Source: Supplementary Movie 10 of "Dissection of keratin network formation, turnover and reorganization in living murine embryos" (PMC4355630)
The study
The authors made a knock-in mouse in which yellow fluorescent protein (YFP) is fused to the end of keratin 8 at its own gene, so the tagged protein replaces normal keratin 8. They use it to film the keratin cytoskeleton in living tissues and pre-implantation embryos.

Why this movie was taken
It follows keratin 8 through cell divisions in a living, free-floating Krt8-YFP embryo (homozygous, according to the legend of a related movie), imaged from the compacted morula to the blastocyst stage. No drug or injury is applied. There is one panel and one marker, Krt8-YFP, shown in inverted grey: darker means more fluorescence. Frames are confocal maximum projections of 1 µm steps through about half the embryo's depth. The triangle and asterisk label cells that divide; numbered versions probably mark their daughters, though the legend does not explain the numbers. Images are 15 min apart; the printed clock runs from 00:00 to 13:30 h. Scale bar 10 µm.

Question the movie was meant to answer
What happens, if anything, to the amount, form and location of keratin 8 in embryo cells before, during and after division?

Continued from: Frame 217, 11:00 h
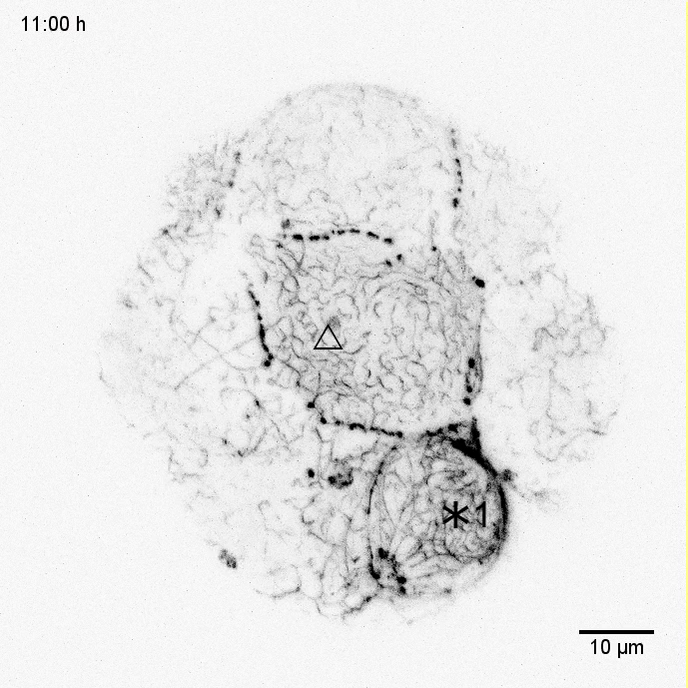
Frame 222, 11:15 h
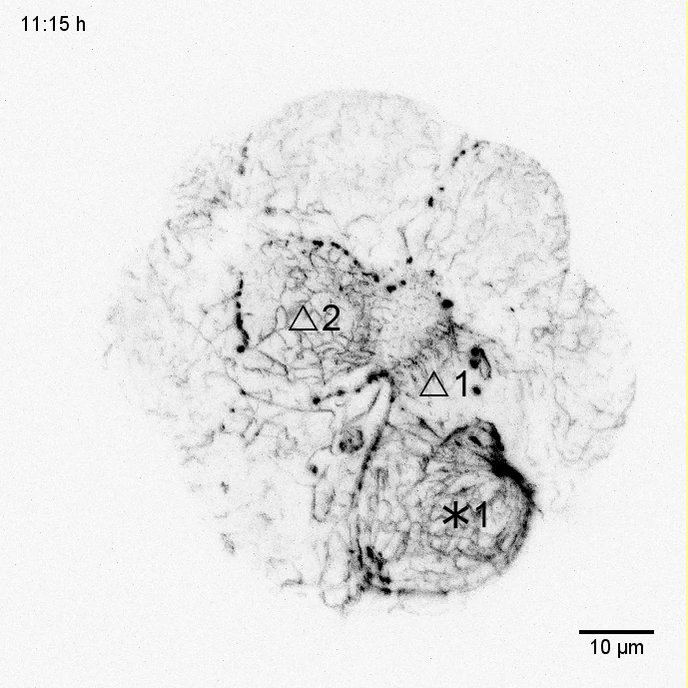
The triangle cell is dividing: its upper and lower borders bend sharply inward within 15 minutes, roughly halving its waist, and the authors now mark two daughters. Because curled filaments had spread through the cell from about 10:15 h, before this constriction, keratin does reassemble ahead of visible cytokinesis. An actomyosin ring, unlabelled here, probably drives the furrow. The dotted lower contact is drawn into the cleft with its keratin still on it, so neighbours probably stay attached as the cell divides.

Daughter 2 already has long, branching filaments, with some haze still between them. The region between the labels keeps a fine haze edged by short, aligned threads, perhaps ordered by the furrow, while the area around label 1 looks keratin-poor. Unequal inheritance is possible, but so is a daughter lying partly out of view.

Asterisk daughter 1 spreads again and its mesh opens. Its thick outer band frays into filaments fanning from a dense hub, so bundled keratin is probably rejoining the network.

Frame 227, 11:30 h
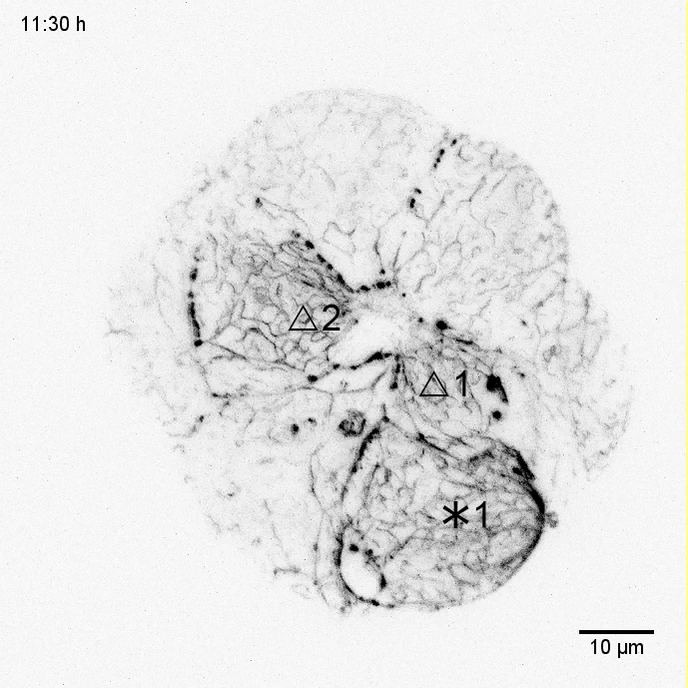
The triangle cell's daughters draw apart and turn recovered keratin into separate networks, consistent with cytokinesis nearing completion. Daughter 2 shifts away from the cleft within 15 minutes and links its threads into closed loops, with denser filaments converging on the division site. Daughter 1 now holds curved threads throughout, correcting my impression of a keratin-poor cell: the hazy region between the labels was probably part of it. This weakens the case for unequal inheritance. Only a faint hazy strip still lies between the daughters, perhaps a bridge remnant or another cell's surface.

Beside it opens a smooth, almost keratin-free space, which could be a fluid-filled gap or a keratin-poor cell surface. A similar oval with a dense keratin rim opens where asterisk daughter 1 had its cluster of contact dots. That is where the lens-shaped area lay until about 10:15 h, so the same small face has probably reopened as this daughter spreads, rather than a new pocket forming. Its interior is slightly brighter than the surrounding medium, which fits a keratin-poor cell lying there better than an empty hole, though a gap above deeper cells remains possible.

Asterisk daughter 1 spreads and flattens, its dense hub loosening into a thinner outer band and broad mesh, so its keratin is redistributing as it regains an epithelial shape.

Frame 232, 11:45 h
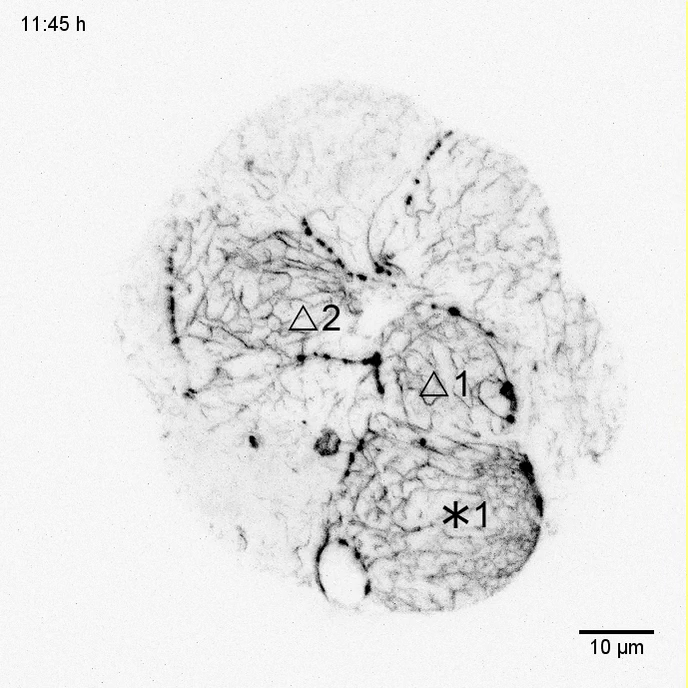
The triangle cell's daughters are re-spreading after division and restoring keratin-lined contacts. Daughter 1 rounds out into the space beside the cleft, and a thin strand now joins separate dots along its outer flank, as if filaments are linking surviving contact sites. Daughter 2's threads lengthen, many running toward the former division site. Below it, the two borders that framed a narrow lens settle into one straight, beaded line ending in a dense node, probably a multicellular junction, though turning may help align them. Because the cleft space narrows, it looks less like an expanding fluid pocket than I suggested.

The oval beside asterisk daughter 1 persists and enlarges slightly, with weak signal inside, as expected of a keratin-poor cell face framed by its neighbours' contacts. A smaller keratin-rimmed loop appears against triangle daughter 1's dense flank contact; a vacuole or small gap could explain it. Asterisk daughter 1's outer band breaks into patches as its mesh becomes finer and more even, so cortical keratin is probably still rejoining the interior network.

In the lower neighbour, a faint, even Krt8-YFP haze spreads through the outer part as its sparse threads thin there, while its clumps remain. This may be another cell beginning mitotic disassembly, though a hazier region turning into view would look similar.

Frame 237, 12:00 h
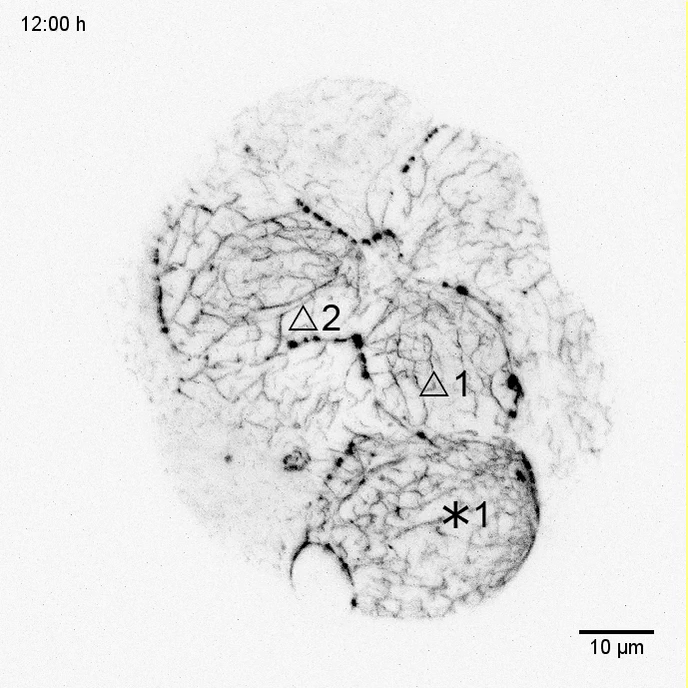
The triangle cell's daughters are now turning regrown keratin into interphase-like networks and closing the gap left by division. In daughter 2, threads link into larger polygonal loops near its outer beaded border, while a few thicker strands curve toward the former division site, suggesting filaments are joining and bundling. Daughter 1's threads lengthen, and several straight ones now fan from the dense node into the former cleft. That space fills with threads rather than expanding, which fits re-spreading of the daughters and further weakens the fluid-pocket idea. Above it, separate dots line up into an almost continuous beaded border.

The oval beside asterisk daughter 1 loses its lower rim and becomes an arch at the embryo's edge. Faint signal still fills the arch and fades toward the medium, so it looks more like a keratin-poor cell face than an empty cleft. That daughter's mesh stays even.

In the lower neighbour, the haze is about twice as strong as at 11:30 h and few threads remain in its outer part, while those near triangle daughter 2 persist. Its large clump loosens into a granular ring and the smaller one fades. Haze, filament loss and clump dissolution together match the two marked cells as their networks broke down, so mitotic entry is now likely, although no division is visible.

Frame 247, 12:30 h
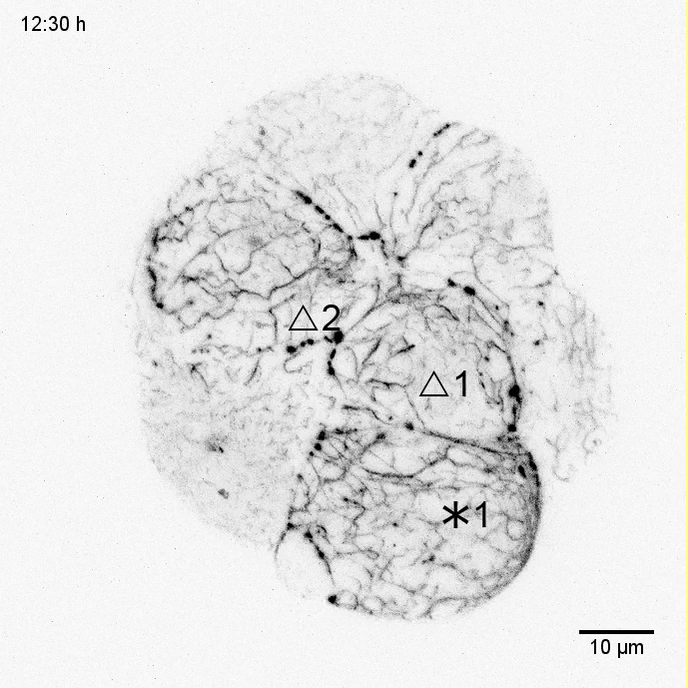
The daughters are coarsening their regrown keratin, joining fine threads into fewer, thicker bundles as expected on return to interphase. In asterisk daughter 1, short threads link into loops by 12:15 h, and by 12:30 h long cables run beneath its border with triangle daughter 1. A continuous strand now lines that border from the surviving dot to the outer corner, so contact lining lost in mitosis is being restored, probably by lateral bundling between anchoring sites. Triangle daughter 1 thickens filaments near its edges and node while its centre clears, perhaps over a re-formed nucleus. Triangle daughter 2's fine threads give way to larger, kinked loops.

The lower neighbour does the reverse: its granular ring shrinks and then smears, and its longer threads break into fine specks as its haze strengthens. This makes mitotic entry still more likely, though turning also shifts the cell.

The oval now shows a faint outer rim and weak internal signal, so a keratin-poor cell bulging at the embryo's surface fits it best.

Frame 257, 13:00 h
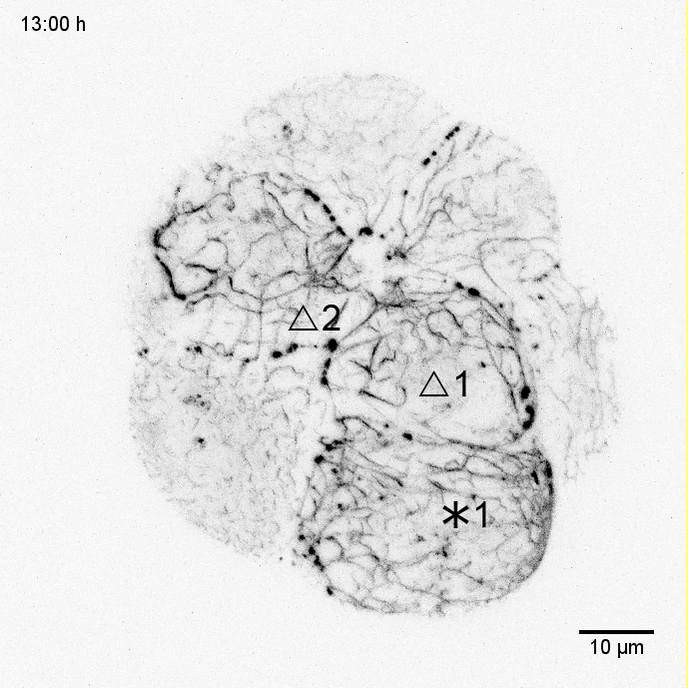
The daughters are still remodelling keratin rather than simply thickening it. Triangle daughter 2 coarsens most: its short threads join into larger loops, and separate deposits on its outer edge become a thick, kinked cable, mainly after 12:45 h. Filaments probably bundle between anchored sites, though edge-on turning may add density. Triangle daughter 1 keeps a keratin-poor centre, while thicker strands persist around its edge, fitting a nucleus surrounded by filaments.

Asterisk daughter 1 shows that bundling is reversible: its long cables beneath the border with triangle daughter 1 thin by 12:45 h and are mostly shorter threads by 13:00 h, so my picture of steady coarsening was too simple. The strand along the border itself and its dots persist, suggesting that keratin at contacts is more stable than the cables beside them.

The oval shrinks and disappears within 30 minutes, consistent with a retracting bulge or turning out of view.

The lower neighbour's large aggregate disperses into specks, yet short threads reappear within its haze, which does not fade. This resembles the regrowth seen in the marked cells before they divided, but no division is visible.

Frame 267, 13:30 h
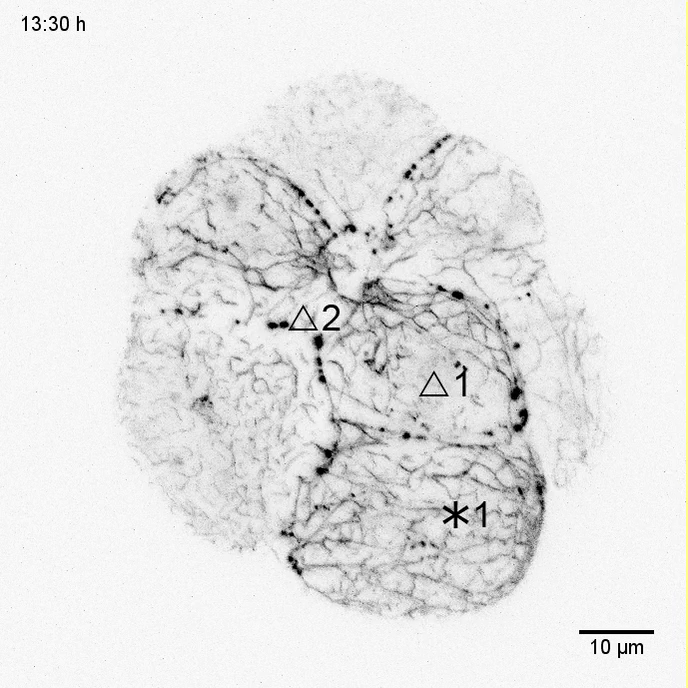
The daughters are drawing their regrown keratin into networks organised around persistent contact sites. Triangle daughter 2 changes most: by 13:15 h filaments gather near the keratin-poor spot it shares with daughter 1, and by 13:30 h its rounded loops become long strands radiating from this hub. A facing hub in daughter 1 sends bundles along its upper border. Anchoring at their new contact could explain the pair, but adhesion and midbody markers are absent. Daughter 2's thick outer cable largely disappears, so it was either transient or an edge-on view. Asterisk daughter 1 now has an even mesh across most of its cell.

In the lower neighbour, specks give way to longer, curled threads while the haze stays as strong as before. The marked cells passed through the same mixed state before dividing, so this cell is more likely still in mitosis than past it; no furrow is visible. A granular clump remains, so its aggregates had not fully dispersed.

Overall, these cells reversibly convert much of their keratin network to a diffuse pool around division, retain some contact deposits, and rebuild filaments before separation is complete.

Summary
The embryo's outer cells build a keratin cytoskeleton, then reversibly dismantle much of it around division. At 00:00 h, Krt8-YFP forms only specks and short fragments, concentrated at contacts. Over the next hours the contacts become beaded, almost continuous lines, while the asterisk cell assembles a looped mesh by 07:45 h and the triangle cell lags.

At 08:30 h the asterisk cell's mesh breaks into short threads and diffuse haze; the triangle cell follows at about 09:30 h. Phosphorylation by mitotic kinases probably drives this, as in other epithelial cells. Contact lines thin to dots, which persist. Short threads reappear from about 09:15 h in the asterisk cell and 10:00 h in the triangle cell, which furrows visibly at 11:15 h. The asterisk cell's division is inferred from its abrupt shape change at 10:30 h and relabelling at 10:45 h. A third, unmarked cell turns hazy from about 11:45 h and is still hazy, with regrowing threads, at the end.

By 13:30 h the daughters have rebuilt networks linked to contact deposits. A surrounded cavity is not clearly visible, so blastocyst formation cannot be judged from keratin alone.

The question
The movie answers this in large part. Form is clearest: mesh before division (07:45 h), haze with short threads around mitosis (08:30–09:30 h), dispersed regrowth within persisting haze (10:15 h) and networks in daughters (11:30–13:30 h). Regrowth precedes the triangle cell's furrow by about an hour. Location also changes: interior filaments become diffuse, while many contact dots remain, including along the cleft.

Amount rises across the movie: the embryo's projected signal grows three- to fourfold by 07:45 h and at least fivefold by 13:30 h. The asterisk cell's total stays within about 5% from 08:15 to 10:30 h while its outline shrinks from about 680 to 375 µm², so its haze reflects conversion and crowding rather than extra keratin or loss. The triangle cell's total dips by about a quarter by 10:15 h and then recovers, so half-depth projection, hand-drawn outlines and turning still limit any exact total. Without a chromosome marker, mitotic stages are inferred, and one asterisk daughter is never identified.

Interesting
Keratin clumps disappear with, or shortly after, the mesh in both marked cells (08:45 and 09:30 h), and the lower neighbour keeps its own until it too turns hazy (12:00–13:00 h). They may be mitotically soluble stores. Confidence is moderate, because turning could hide them and one clump remains in the third cell. Whole-volume imaging with a chromosome marker, plus photoconverted keratin, could test whether their material enters new filaments.

Filaments regrow throughout the cytoplasm an hour or more before separation, while haze persists, so falling kinase activity at mitotic exit may not be the trigger. In the authors' mid-blastocyst movie of another dividing cell, the haze shows no comparable threads until the furrow forms, so early regrowth may depend on keratin level or stage. I am fairly confident of the pattern, not of the cause. Faster imaging with a kinase-activity sensor and a chromosome marker would test it.

Two dense filament hubs face each other across a keratin-poor spot between the triangle daughters (13:30 h). In that other movie, filaments also fan into both daughters from a dense focus at the cleavage site, within about 15 minutes of furrowing. The hubs could mark new adhesions or midbody-guided anchoring. Confidence is moderate, because the embryo turns. Imaging desmoplakin, a midbody marker and membrane together, then ablating the midbody, would distinguish these.

